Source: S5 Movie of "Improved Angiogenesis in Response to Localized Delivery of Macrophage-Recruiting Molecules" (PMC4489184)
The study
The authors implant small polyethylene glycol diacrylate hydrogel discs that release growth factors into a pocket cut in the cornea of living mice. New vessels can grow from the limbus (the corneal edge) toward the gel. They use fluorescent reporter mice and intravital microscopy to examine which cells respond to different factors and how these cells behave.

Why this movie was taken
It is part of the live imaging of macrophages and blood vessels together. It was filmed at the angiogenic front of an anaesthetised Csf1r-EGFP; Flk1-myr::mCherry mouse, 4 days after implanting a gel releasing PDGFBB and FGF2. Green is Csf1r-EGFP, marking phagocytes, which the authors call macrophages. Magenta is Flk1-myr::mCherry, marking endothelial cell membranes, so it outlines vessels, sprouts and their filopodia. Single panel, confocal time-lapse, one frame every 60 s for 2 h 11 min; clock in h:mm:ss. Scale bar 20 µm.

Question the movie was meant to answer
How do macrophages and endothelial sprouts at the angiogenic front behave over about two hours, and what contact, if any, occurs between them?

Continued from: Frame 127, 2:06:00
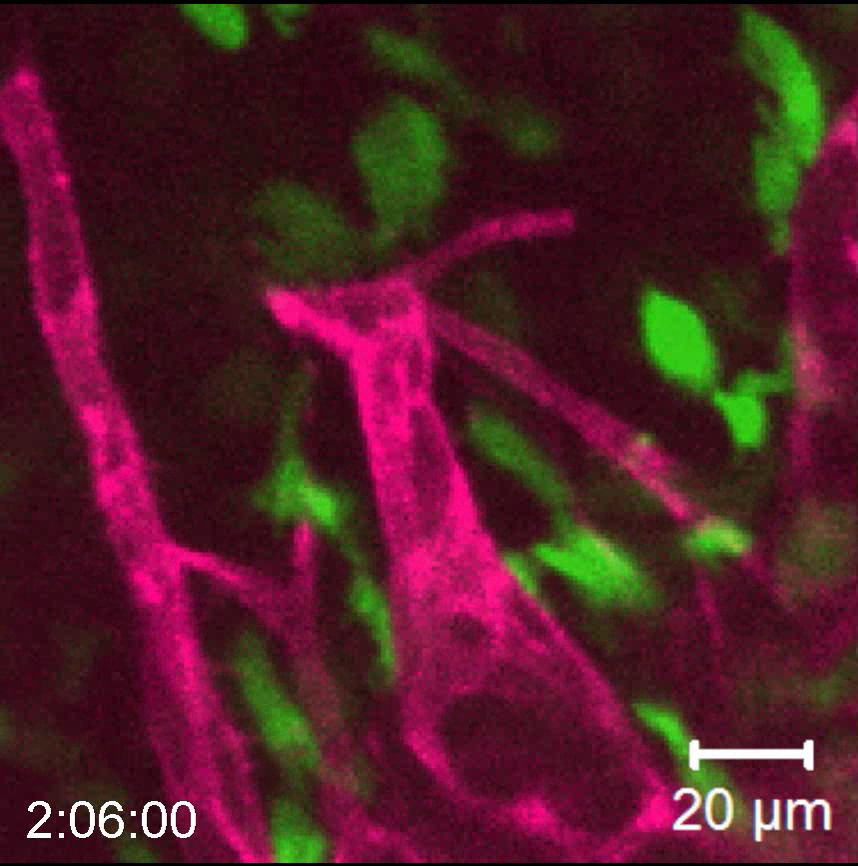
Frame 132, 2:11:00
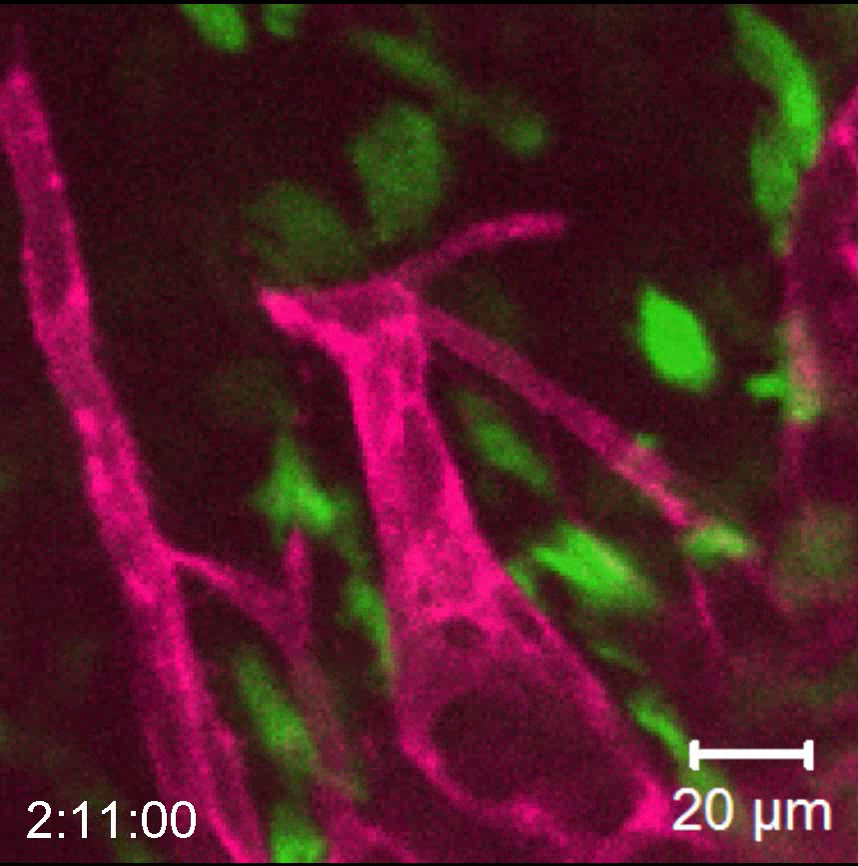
The macrophage pair now separates fully, and its smaller member goes to the endothelium. The thin strand to the oval Csf1r-EGFP body is gone by about 2:08, and the branched part shifts roughly 10 µm in five minutes, about 2 µm/min, until much of its signal lies along the right-hand vessel wall. Its arm was there first, so it probably gripped the wall and pulled its body after it. This favours two cells over one stretching cell, though a fragment cannot be excluded.

Elsewhere, the macrophage at the slender process withdraws most of its arm toward the fork. The one beside the central sprout keeps its foot on the wall, and its blunt process now appears as a separate lobe, either pinched off in this plane or another cell. The side process still ends at its macrophage, and both of its new filopodia persist.

Over two hours, macrophages repeatedly make and drop apparent contacts, a few lasting. Sprout stalks barely advance, but their branches diverge: the thick part of the side process has gained about 25 µm toward the right-hand vessel, while the fork's left process and the slender process, after early growth, have shortened by some 10 µm or more. Macrophages were present at both the growing and the retracting branches, so whether their touch influences either outcome remains unanswered.

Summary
The main corneal sprout stalks barely advanced in 2 h 11 min: the central fork kept its place over its base, and the neighbouring sprout's tip gained about 5 µm. Csf1r-EGFP macrophages meanwhile continually reshaped and exchanged contacts. One macrophage ahead of the central sprout reached its fork by about 0:12-0:16, held on for roughly an hour and let go by 1:22. Another left the right-hand vessel, travelled at about 2 µm/min to the fork's right process (1:22-1:33), released it by 1:41 and joined a neighbouring macrophage. That pair separated by about 2:08, and the smaller cell settled on the right-hand vessel.

The endothelium remodelled strongly in its branches. The lower side process carried a faint thread toward the right-hand vessel from the start; its thick part advanced along it from about 30 to 56 µm, roughly 0.2 µm/min and fastest at about 1:00-1:33, until it abutted a rounded macrophage, and it put out new filopodia from about 1:43. The fork's left process shortened by about 10 µm and lost its filopodia. The slender process grew about 10 µm, then retracted about 15 µm after 1:30, and its filaments to the central sprout broke.

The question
The movie answers this partly. Macrophages move within minutes, endothelial branches over tens of minutes. Apparent contacts are frequent and often reversible, as at the fork (about 0:12-1:22) and the right process (1:28-1:41); those on the side process's thread and at the slender process last most of the film. The thread seems to meet the right-hand vessel by 0:52 where a macrophage lies, but one optical view cannot prove membrane contact, and no completed fusion or shared lumen is seen. In zebrafish wounds macrophages stay with sprouts through joining (PMC6028026), and in mouse retina microglia, the local macrophages, sit where tip cells touch. In aortic ring cultures, however, microglia stimulate sprouting by soluble factors without contact (PMC3018482). This movie tests neither mechanism.

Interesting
1. One branch grows while two shrink. The central sprout may select the side process, whose thread reached a neighbour early, and withdraw others. A macrophage sits at the growing branch, but one also sits at the retracting slender process, so contact alone does not predict outcome. Confidence is high that the branches diverge and low for the cause; a slow focus change may exaggerate lengths. Volumetric imaging with macrophage depletion would test it.

2. Some macrophages roam, whereas the spindle-shaped cell between the left and central sprouts stays almost in place. These could be distinct subsets or temporary states. In the study's day-11 movie the Csf1r-EGFP pattern changes less: mean overlap after 10 minutes is 0.76, against 0.58 here, one field each. Vessel maturity might therefore favour the static state. Confidence is high for the behaviour and low for the cause. Photoconversion and subset markers would help.

3. Macrophages pair and separate (0:20-0:38; 1:44-2:08), and one then moves to a vessel. They might exchange signals or simply collide. Confidence is moderate that these are separate cells. Multicolour macrophage labelling would resolve their identities, and comparing tracks before and after contact would test for an effect.

